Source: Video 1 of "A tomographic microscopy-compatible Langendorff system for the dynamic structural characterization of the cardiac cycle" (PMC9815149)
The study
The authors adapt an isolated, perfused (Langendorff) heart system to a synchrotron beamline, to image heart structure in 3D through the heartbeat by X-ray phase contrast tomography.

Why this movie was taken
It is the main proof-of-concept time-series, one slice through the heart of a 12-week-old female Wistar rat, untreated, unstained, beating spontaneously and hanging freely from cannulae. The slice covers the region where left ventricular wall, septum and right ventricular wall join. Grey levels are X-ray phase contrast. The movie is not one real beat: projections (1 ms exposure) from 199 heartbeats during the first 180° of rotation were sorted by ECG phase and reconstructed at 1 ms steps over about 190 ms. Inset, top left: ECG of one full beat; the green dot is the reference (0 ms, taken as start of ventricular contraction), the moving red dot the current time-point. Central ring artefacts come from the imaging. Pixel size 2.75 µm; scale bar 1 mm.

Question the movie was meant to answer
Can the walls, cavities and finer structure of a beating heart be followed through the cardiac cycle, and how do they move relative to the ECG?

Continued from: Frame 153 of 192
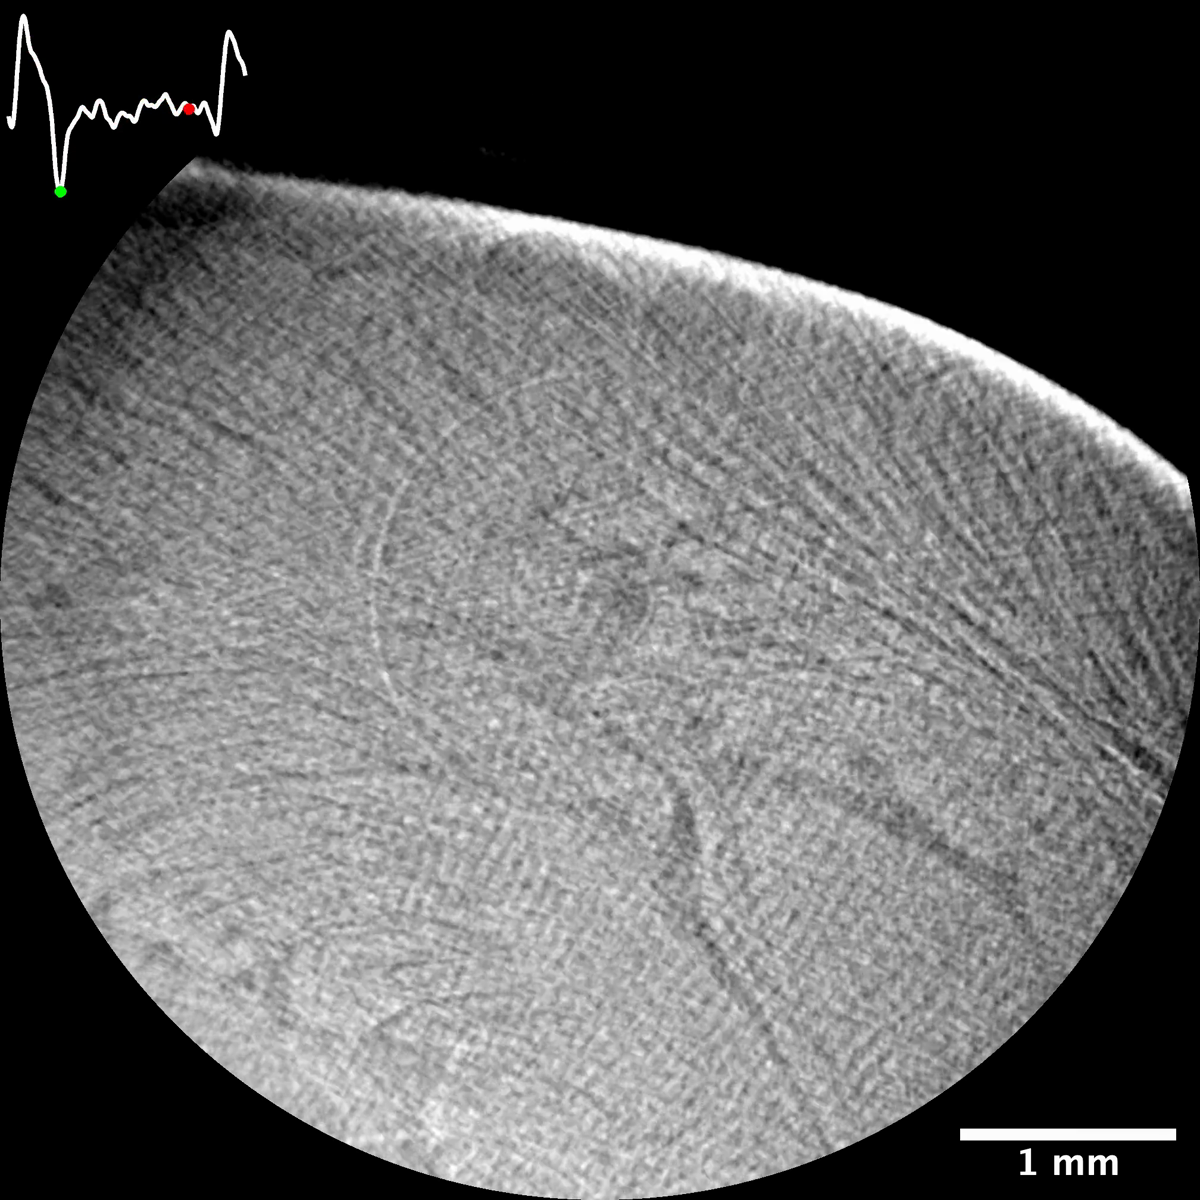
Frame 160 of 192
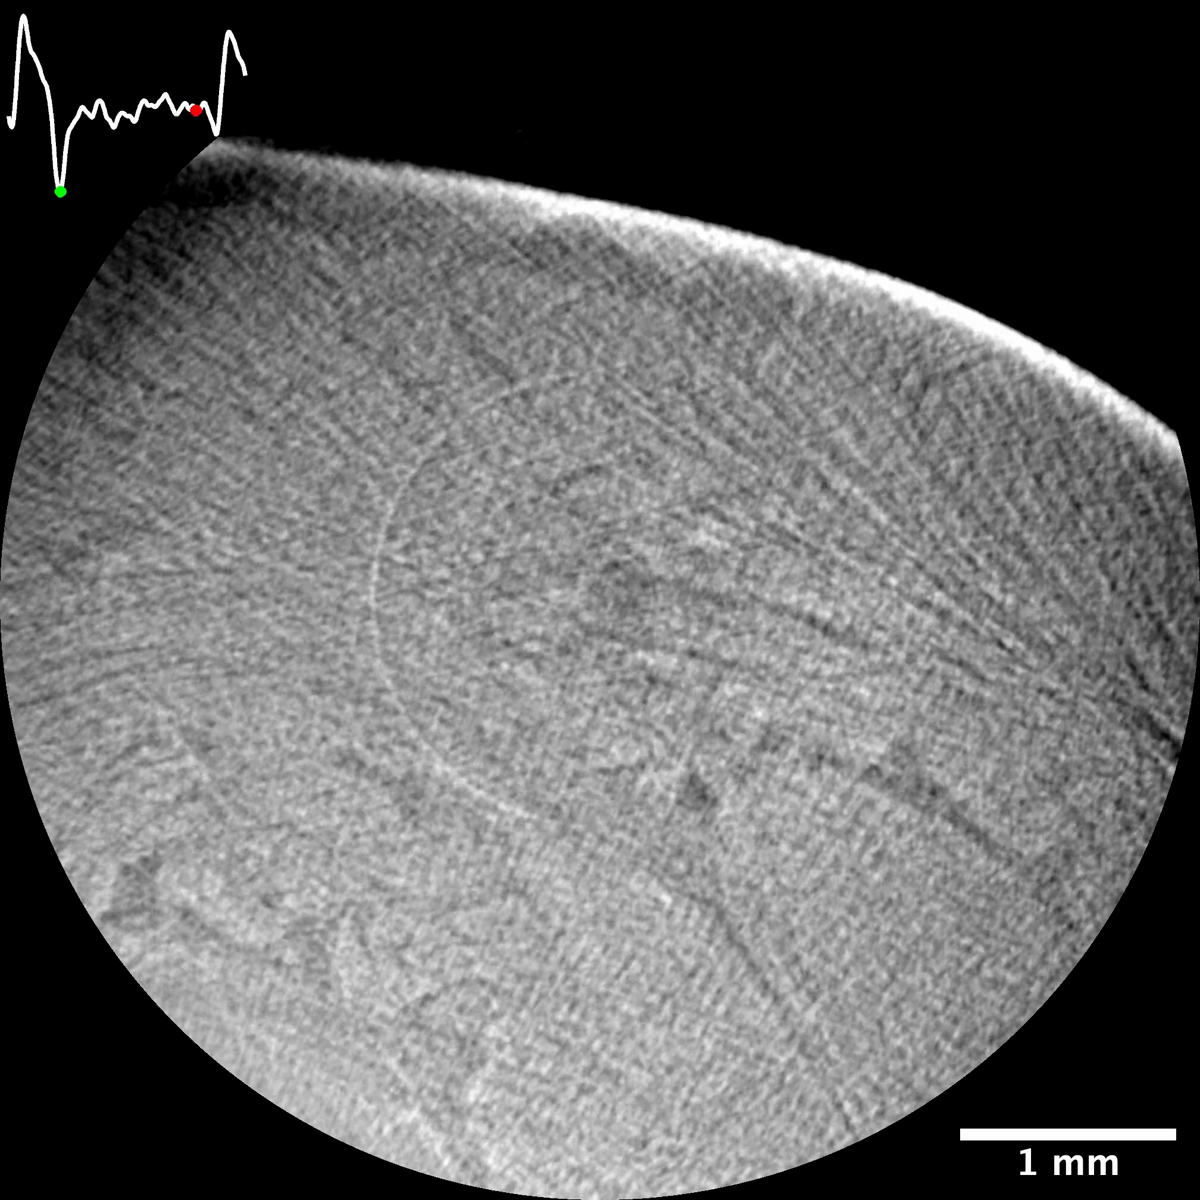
Outward motion continues almost equally over both ventricles, and the left inner surface recovers. By roughly 129 ms after the reference, still before the next ECG deflection, the epicardium has moved out by about 0.12 mm on each side and reached about 20 µm per ms, faster than at any point in early relaxation. The deeper layers move with it by a similar distance, so the walls are carried outward rather than thinned. Midway, a dark recess joins the folded contours deep to the left wall and persists, so trabeculae may be separating as the cavity reopens. Through-plane motion could also bring them in.

The right ventricle does not widen in parallel. Its septal cleft shrinks to a small dark wedge and a thin line, shifted about 0.1 mm away from the left ventricle, while the free-wall cleft stays distinct and moves outward. The earlier broad fork was therefore not lasting cavity opening at this level.

Some subepicardial cleavage planes fade while flatter lines and a branching, possibly vascular profile emerge, again suggesting tissue crossing the slice.

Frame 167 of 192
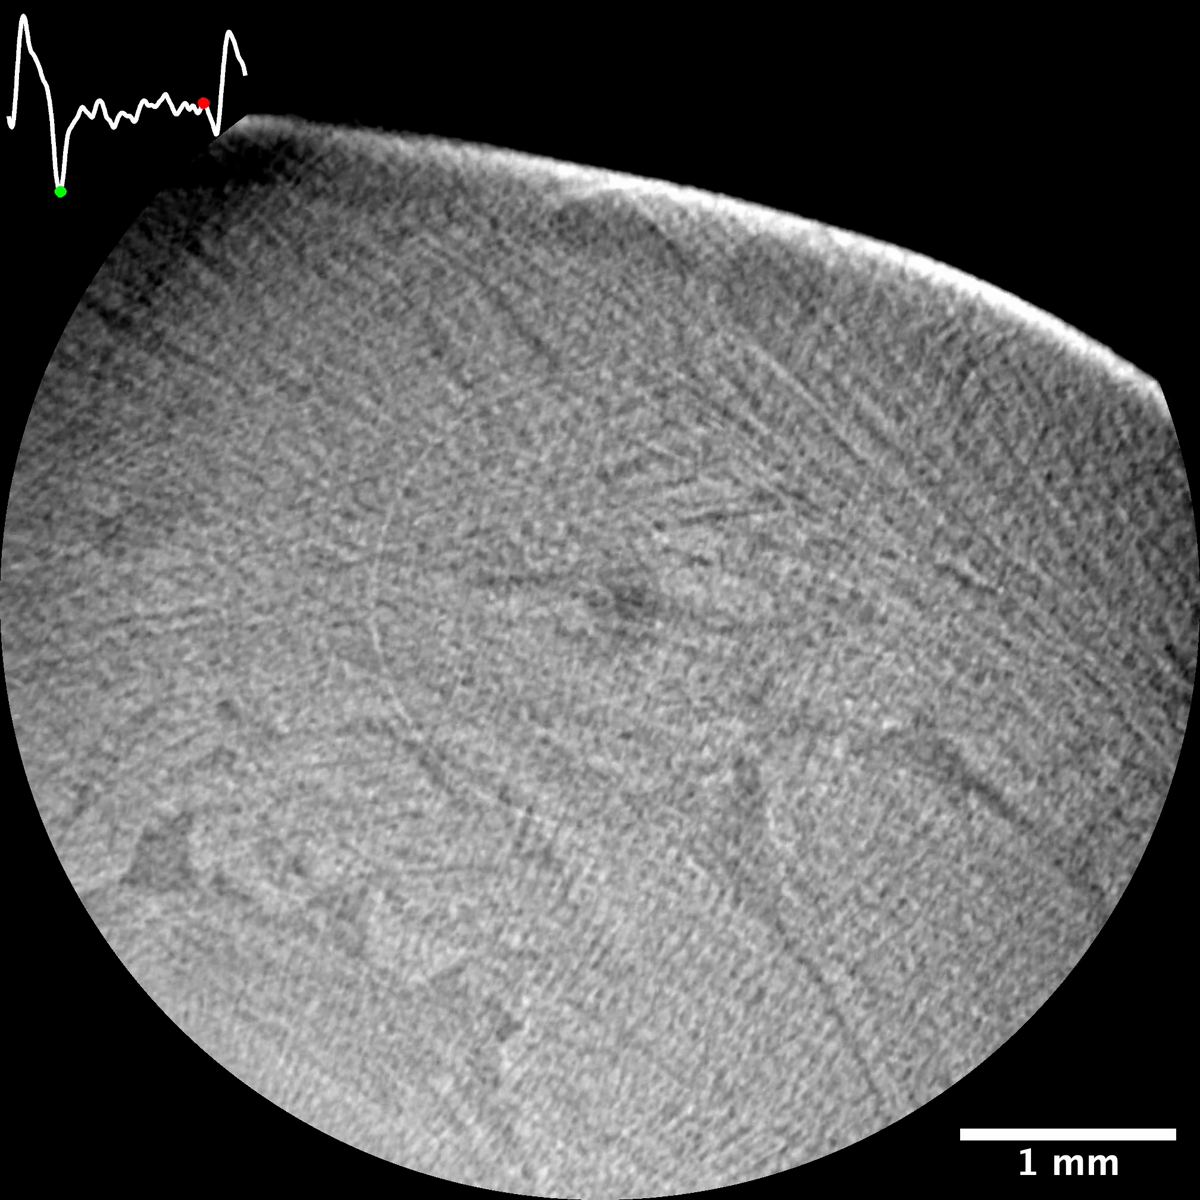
The ventricles expand fastest here, late in diastole, about 136 ms after the reference and roughly 12 ms before the next sharp ECG deflection begins. The epicardium moves out by about 0.15 mm over both ventricles, at about 21 µm per ms, the peak outward speed of the cycle, probably through elastic recoil, refilling or return of the whole heart.

The left cavity's recess enlarges and its folded border sharpens, which strengthens the case for trabeculae separating. The recess moves outward about as far as the overlying epicardium, so wall thinning is not shown. It also shifts away from the left ventricle by about 0.1 mm, as do the septum and both clefts around the right ventricular bundle. The bundle keeps roughly its width, so this interval is a shared translation of the whole visible segment, from swinging, untwisting or cavity filling, rather than right cavity opening.

Dome-shaped dark profiles, probably coronary vessels, emerge beneath the epicardium, while cleavage planes of opposing slope meet deeper. New tissue is entering the slice, perhaps returning toward its pre-contraction level.

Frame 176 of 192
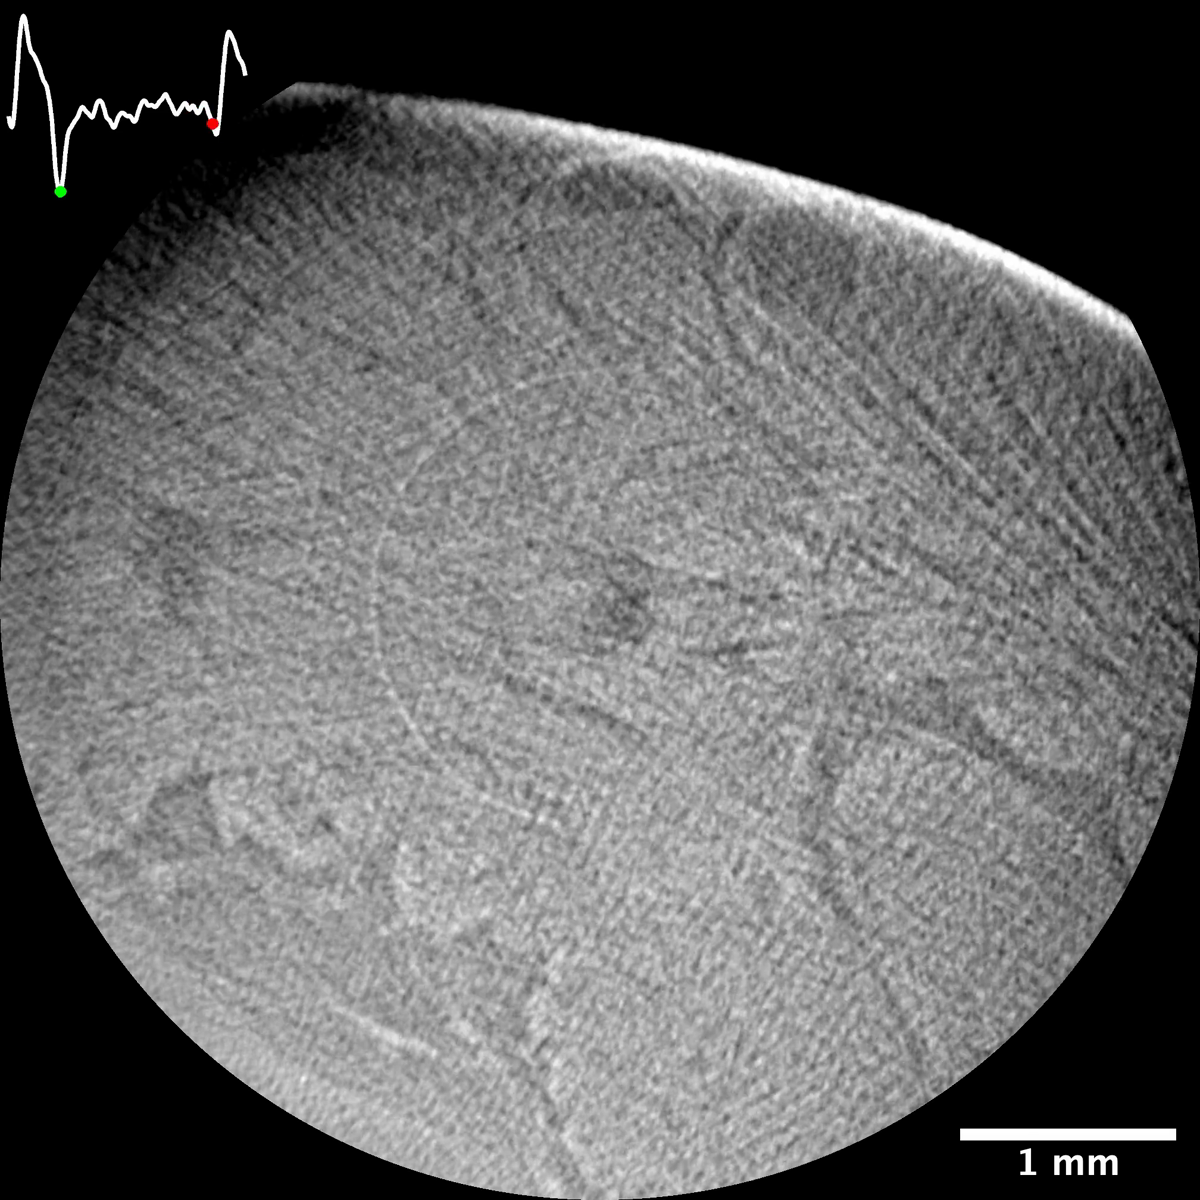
The ventricles are still moving outward at end-diastole. About 145 ms after the reference, the ECG has begun the small dip before its next sharp deflection, yet neither wall has turned inward. The epicardium moves out fairly steadily by nearly 0.2 mm, with the left side still matching the right, probably because recoil or refilling is shared across the segment.

The right ventricular clefts darken and broaden into a clearer fork, which persists. Both move outward by about 0.2 mm and away from the left ventricle, leaving the bundle's width similar. Shared displacement therefore still dominates, though its surfaces may be separating again.

The left cavity's trabeculated border becomes more continuous deeper along the septum, which fits trabeculae unfolding. Its recess again keeps pace with the epicardium, so wall thinning remains unshown.

A dark subepicardial oval, possibly a coronary vessel, sharpens beside a forked line, and a deep oblique plane emerges. Tissue still crosses the slice, perhaps approaching its pre-contraction level.

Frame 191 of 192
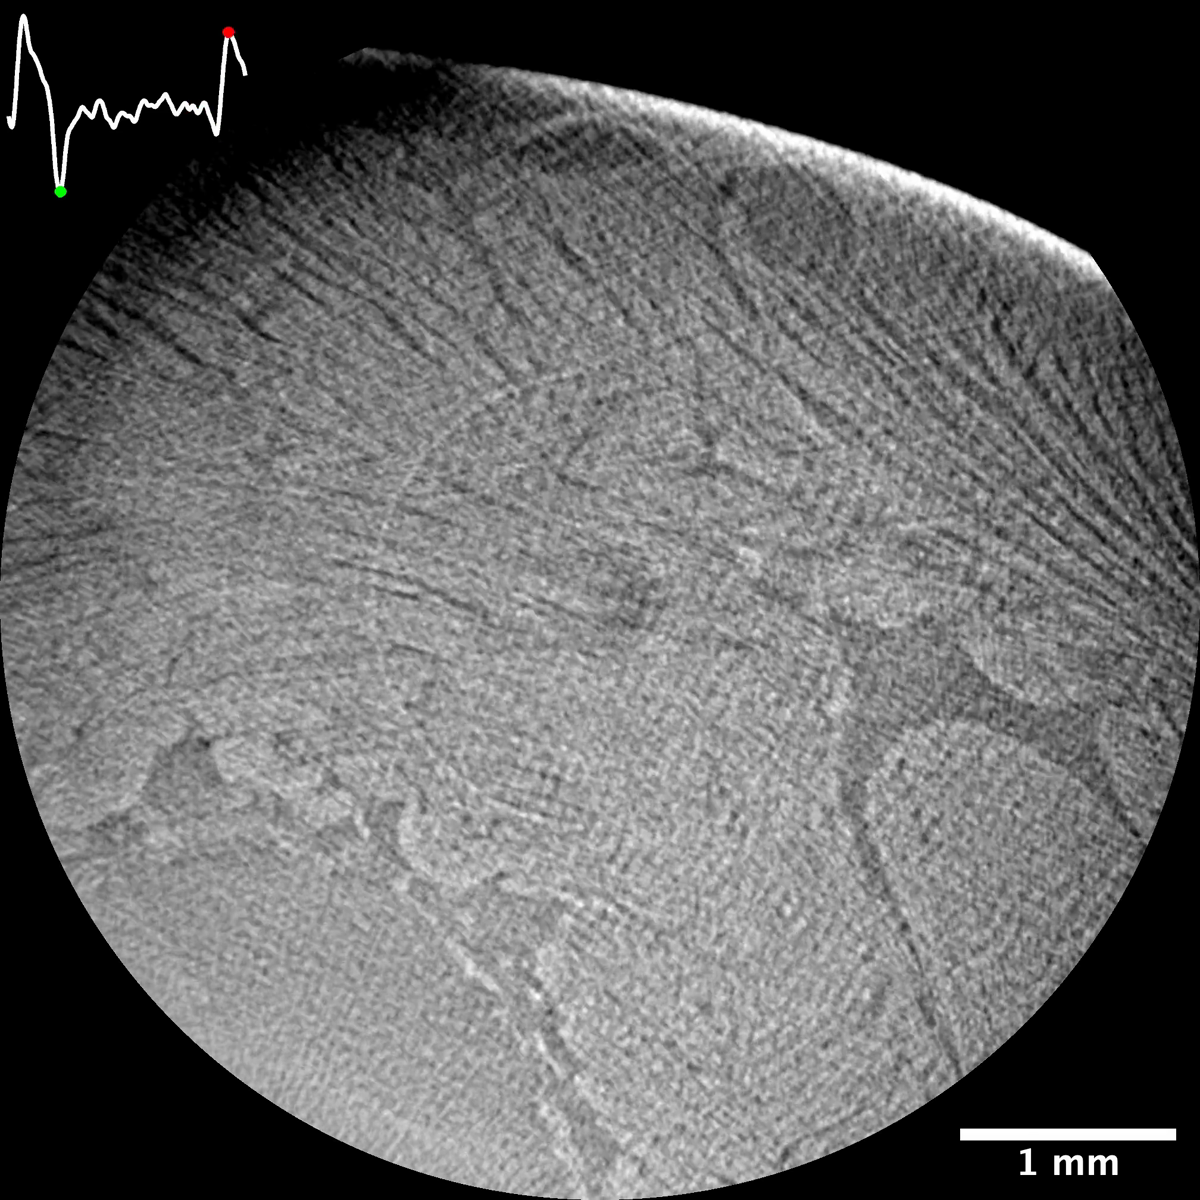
The ventricles reach their most open end-diastolic state while the next electrical deflection builds. About 160 ms after the reference, the ECG has risen from the dip to its sharp peak, yet the epicardium is still moving outward, by about 0.2 mm over both ventricles, fastest early and then slowing to only a few micrometres per millisecond. The walls are nearly at rest as the peak arrives, and no inward motion has begun. If the peak is ventricular, this is the expected lag while calcium release and cross-bridge force build; if it is atrial, ventricular activation has yet to come.

The right ventricular clefts widen early into a persistent triangular space. The free wall moves outward while the arched bundle shifts sideways, so its surfaces now separate, beyond the shared displacement I emphasised before. The left ventricular trabeculated border becomes continuous and sharp, fitting trabeculae unfolding, but neither the left wall nor the septum clearly thins.

Dense subepicardial cleavage planes return as motion slows, and the probably coronary oval persists. Together with the clefts, they resemble the starting anatomy, so the cycle closes consistently, although phase-sorting favours that. Recovered sheetlet visibility still cannot establish reorientation.

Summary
In this isolated heart, electrical activation normally triggers calcium release, cross-bridge force, shortening and then relaxation. The movie shows only the ECG and the tissue movement, averaged over many beats. Taking the reference as 0 ms, the walls stayed nearly still for the first few milliseconds, then drifted together about 0.35 mm toward the left ventricular side and crept inward at roughly 15 µm per ms. At 0 ms the inward speed rose to about 40 µm per ms over both ventricles. About two-thirds of the inward motion was complete by 13 ms, when the left ventricular cavity border had become indistinct; the right side led slightly from about 15 ms. The epicardium was furthest in near 43 ms, 1.2 mm from its start on the left and 1.4 mm on the right. Both sides turned outward together, and the sideways drift reversed from about 50 ms. Outward motion then came in two waves: the first gave back about 0.4 mm over the left ventricle, which almost stopped from about 90 to 110 ms, and the second carried the whole wall out by a further 0.75 mm, fastest near 135 ms. The right ventricular clefts showed a broad fork near 109 ms, trabeculated borders returned from about 120 ms, and by 160 ms the anatomy closely resembled the start.

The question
Partly. The epicardium and right ventricular bundle can be followed well against the ECG: slowly inward before the reference, fast inward from frame 33 to about 51, turning at frames 73 to 75, resting over the left ventricle around frames 120 to 140, and outward again to frame 191. The reference marks an abrupt increase in wall speed, not the first movement. The cavities are clear near end-diastole (frames 1 and 191), but the left border is too indistinct at frame 90 to measure narrowing or wall thickening. Cleavage planes and probable vessels are visible in many frames, but a longitudinal view of the same series shows tissue moving about 0.65 mm along the heart's axis in the first 20 ms of contraction and back later. Because the epicardium slopes, a sizeable part of its apparent inward motion probably comes from this sliding, and neither sheetlet reorientation nor vessel compression is established. One slice, averaged over beats, cannot separate contraction from twist or swinging.

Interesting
1. Relaxation is biphasic: the left epicardium rests in mid-diastole, then moves out faster than before, with all layers travelling together and no wall thinning. Late refilling, recoil or the whole heart swinging back could cause it. I am confident of the motion, less so of the cause. Whole-heart 3D motion subtraction with simultaneous ventricular pressure would test it.

2. The walls already slide sideways as a block before the reference. The ECG peak comes about 35 ms before the trough, longer than a normal rat QRS of about 14 ms (PMC8016255), so the peak may be atrial and atrial contraction may pull on the ventricles; a broad ventricular complex or swinging would also fit. Confidence is low. Separate atrial and ventricular electrograms, or ventricular pacing, would test it.

3. The right ventricular clefts open, shrink and reopen (frames 140, 160 and 191). Muscle surfaces may separate unevenly as the wall recoils, but the first opening coincides with axial sliding of the tissue, so a changing level is at least as plausible. Confidence is low to moderate. Tracking the cavity volume in 3D, with and without contrast filling, would distinguish these.

